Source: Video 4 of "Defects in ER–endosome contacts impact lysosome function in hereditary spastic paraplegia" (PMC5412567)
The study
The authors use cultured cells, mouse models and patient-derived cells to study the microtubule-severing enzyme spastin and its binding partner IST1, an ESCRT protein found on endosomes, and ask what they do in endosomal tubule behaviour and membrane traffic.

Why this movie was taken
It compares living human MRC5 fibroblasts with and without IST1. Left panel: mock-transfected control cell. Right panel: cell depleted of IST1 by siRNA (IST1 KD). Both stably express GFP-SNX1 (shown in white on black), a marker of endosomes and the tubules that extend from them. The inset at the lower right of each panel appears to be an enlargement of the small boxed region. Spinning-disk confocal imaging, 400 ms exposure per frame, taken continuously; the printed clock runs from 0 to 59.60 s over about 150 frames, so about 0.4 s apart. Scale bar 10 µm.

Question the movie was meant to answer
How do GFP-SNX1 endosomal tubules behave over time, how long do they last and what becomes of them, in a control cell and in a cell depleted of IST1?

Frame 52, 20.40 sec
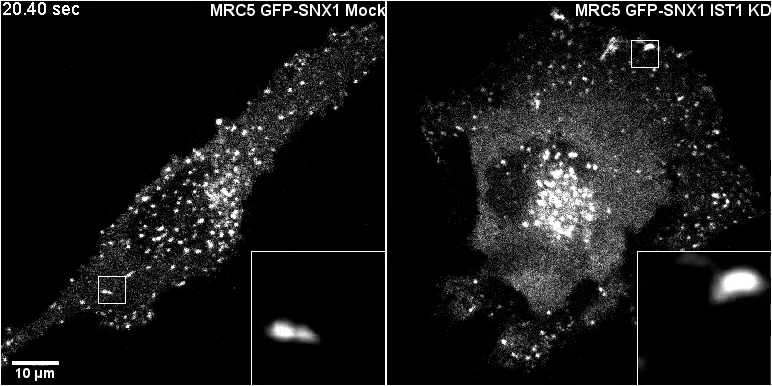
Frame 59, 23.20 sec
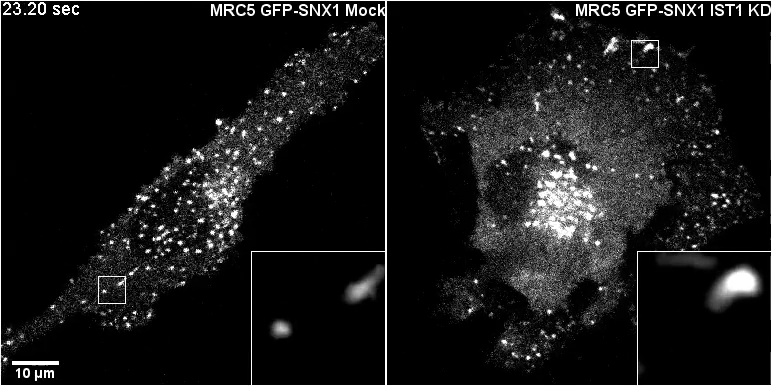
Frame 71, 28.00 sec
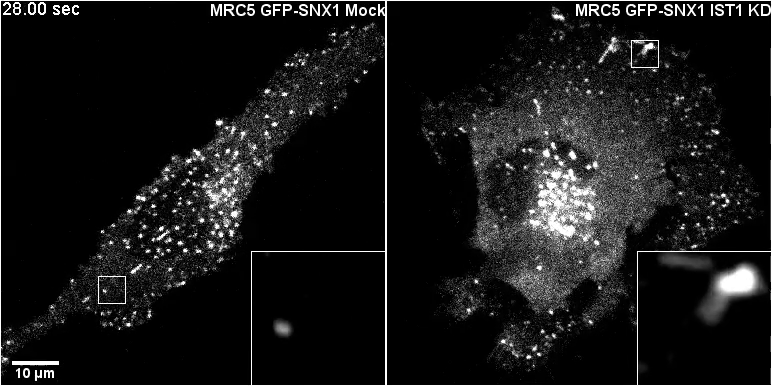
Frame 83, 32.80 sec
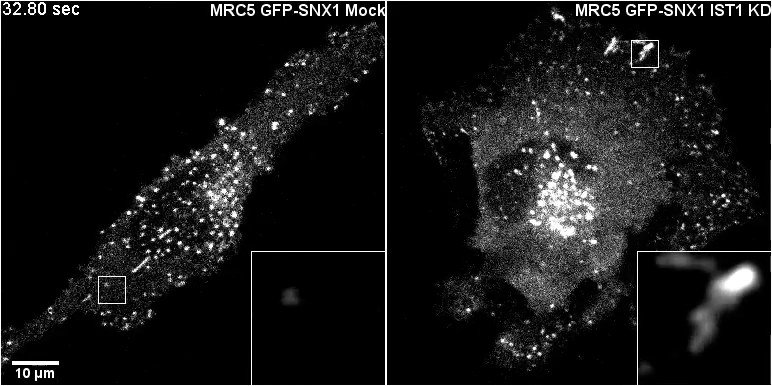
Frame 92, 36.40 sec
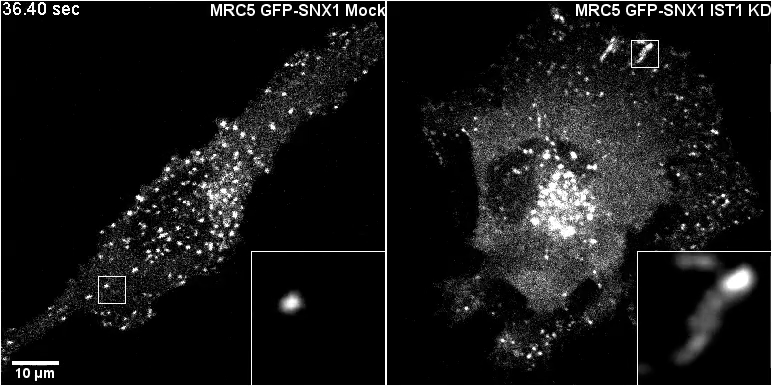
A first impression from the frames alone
Merging of SNX1 bodies precedes tubule growth in both cells. Seen: two control bodies become one brighter body at 16.4-16.8 s, which extends a tubule by about 20 s and releases it at 22.0 s. In the depleted cell the vacuole and its neighbour become one elongated body by about 18.4 s, a thin process appears from about 17.6 s, and the inward taper grows into a tubule by 26-28 s. The carrier that joins the first control endosome at 24.8 s is followed by elongation of its existing tubule to about 5 µm. Inference: fusion may add membrane area, lower tension or concentrate SNX1 above a threshold, and so license tubulation. If so, fusion and fission would be coupled upstream of IST1. The order in time could be chance with three cases, and the depleted process appears at about the same time as the merge rather than clearly after it.

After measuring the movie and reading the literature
Endosome mergers do not predict tubule growth
Of three named mergers only one is clearly followed by a new tubule, and in seven filmed panels (one cell depleted of IST1) 11 of 252 tracked mergers were followed by tubule-like growth, no more than the 12.5 to 14.6 expected without a merger.

The idea is that when two SNX1 endosomes merge, the merged body is primed to grow a tubule. The decisive tests, a marker that proves fusion and a block of fusion, cannot be run on these movies, so cause is untested. What can be tested is order and frequency, and neither supports a rule.

Of three named cases, one keeps the claimed order. In the control inset a mobile body meets another at 16.0-16.4 s; the joined body extends from about 20 s and splits at 22.0 s. Fusion itself is not shown. The visitor came from the first endosome's side and the released element returned there, so docking and departure would look much the same.

The first control endosome began its tubule at 20.0 s, nearly 5 s before the named carrier arrived at 24.8 s. The tubule did lengthen afterwards, from 3.2 µm at 28.0 s to 5.3 µm at 32.8 s, so the first reader's narrower statement is right. An earlier, brief contact at about 9.6 s was also tracked; I cannot exclude that it mattered.

In the single IST1-depleted cell, the vacuole and neighbour touch from frame 1 and draw together slowly in a saturated display. The vacuole already had a tubule at 0 s and released a carrier by about 6 s, before the supposed merger.

Across seven panels of Videos 1, 2 and 4, 11 of 252 tracked mergers were followed by about 1 µm of growth within 10 s; matched objects predicted 12.5 to 14.6. Six variants gave no total excess. Looking back, 19 of 57 tubule onsets had a recent merger against 9 expected by size, with 5 of 7 panels above expectation. Matching movement raised the expectation to 14.9, and reversed movies gave 24 of 61. A cause should show a direction in time; this association mostly does not. My inference is that restless endosomes both collide and change shape.

Against this reading, small residues remain (19 against 14.9; 10 against 7.8), one panel exceeded expectation in the loosest forward variant (5 against 1.7), the detector found only 1 of the 3 named events, overlaps dilute true fusions, and about 1.6-fold enrichment is still allowed. The null covers these seven panels only.

The paper measures tubule duration and fate, not mergers. Kiss-and-run on SNX1 endosomes is published. I recall, but could not open, a 2012 paper proposing that endosome fusion induces tubules. Nothing positive is left as new.

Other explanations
(a) Fusion licenses tubulation: about 10-15%. For: 3-4 s from contact to extension in the inset; lengthening 3.6 s after the carrier joins the first endosome, with about 60% more signal; the residues listed above. Against: no total excess forward, similar excess in reversed time, a tubule before the named merger in 2 of 3 cases. A minority effect among true fusions is not excluded. (b) Docking or kiss-and-run in the control inset, with the visitor leaving elongated: about 40% for that event alone, compatible with the best explanation. For: visitor came from, and released element returned to, the first endosome's side; residual body has about one parent's signal. Against: the released element is brighter than the visitor. (c) Added length at 24.8 s is the arriving tubular carrier itself: likely for the jump to 4.5 µm; it does not explain the later 3.2 to 5.3 µm growth, where alignment, focus or motor pulling are untested. (d) Depleted-cell merger is two touching lobes or bodies drawing closer under display saturation: about 65%, inferred.

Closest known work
Nearest opened: PMC9359993 (FERARI; keyword passages). Same: vesicles join SNX1 sorting endosomes and leave, with one tether combining fusion and fission. Differs: multicolour cargo imaging in worm and mammalian cells; the passages read do not test tubule onset after fusion. Left as new here: nothing positive, only a null count. PMC5412567 (source, opened): tubule fission, not merger. Abstracts only: PMC3091875 (tubule fission triggers acidification and movement) and PMC11498936 (late endosome fusion modes). From memory only, not found by checks and not named in PMC9845747 or PMC4071412 (keyword-searched): Skjeldal et al., J Cell Sci 2012, whose title as I recall it says fusion of early endosomes induces motor-driven tubule formation and fission. If right, the idea is already published and even conflicts with my null; I could not read it.

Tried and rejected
The raw backward test suggested a twofold excess of prior mergers (19 against 9); motility matching reduced it to 19 against 14.9 and reversed time gave a similar excess. Inset sums were rejected as proof of fusion. The first segmentation call (14) printed nothing and was repeated with a faster version (16). Positive control is weak: the forward detector caught only 1 of the 3 named events (f63); the inset partner was tracked too briefly and the depleted pair was never two segments. Search for the remembered 2012 paper failed.

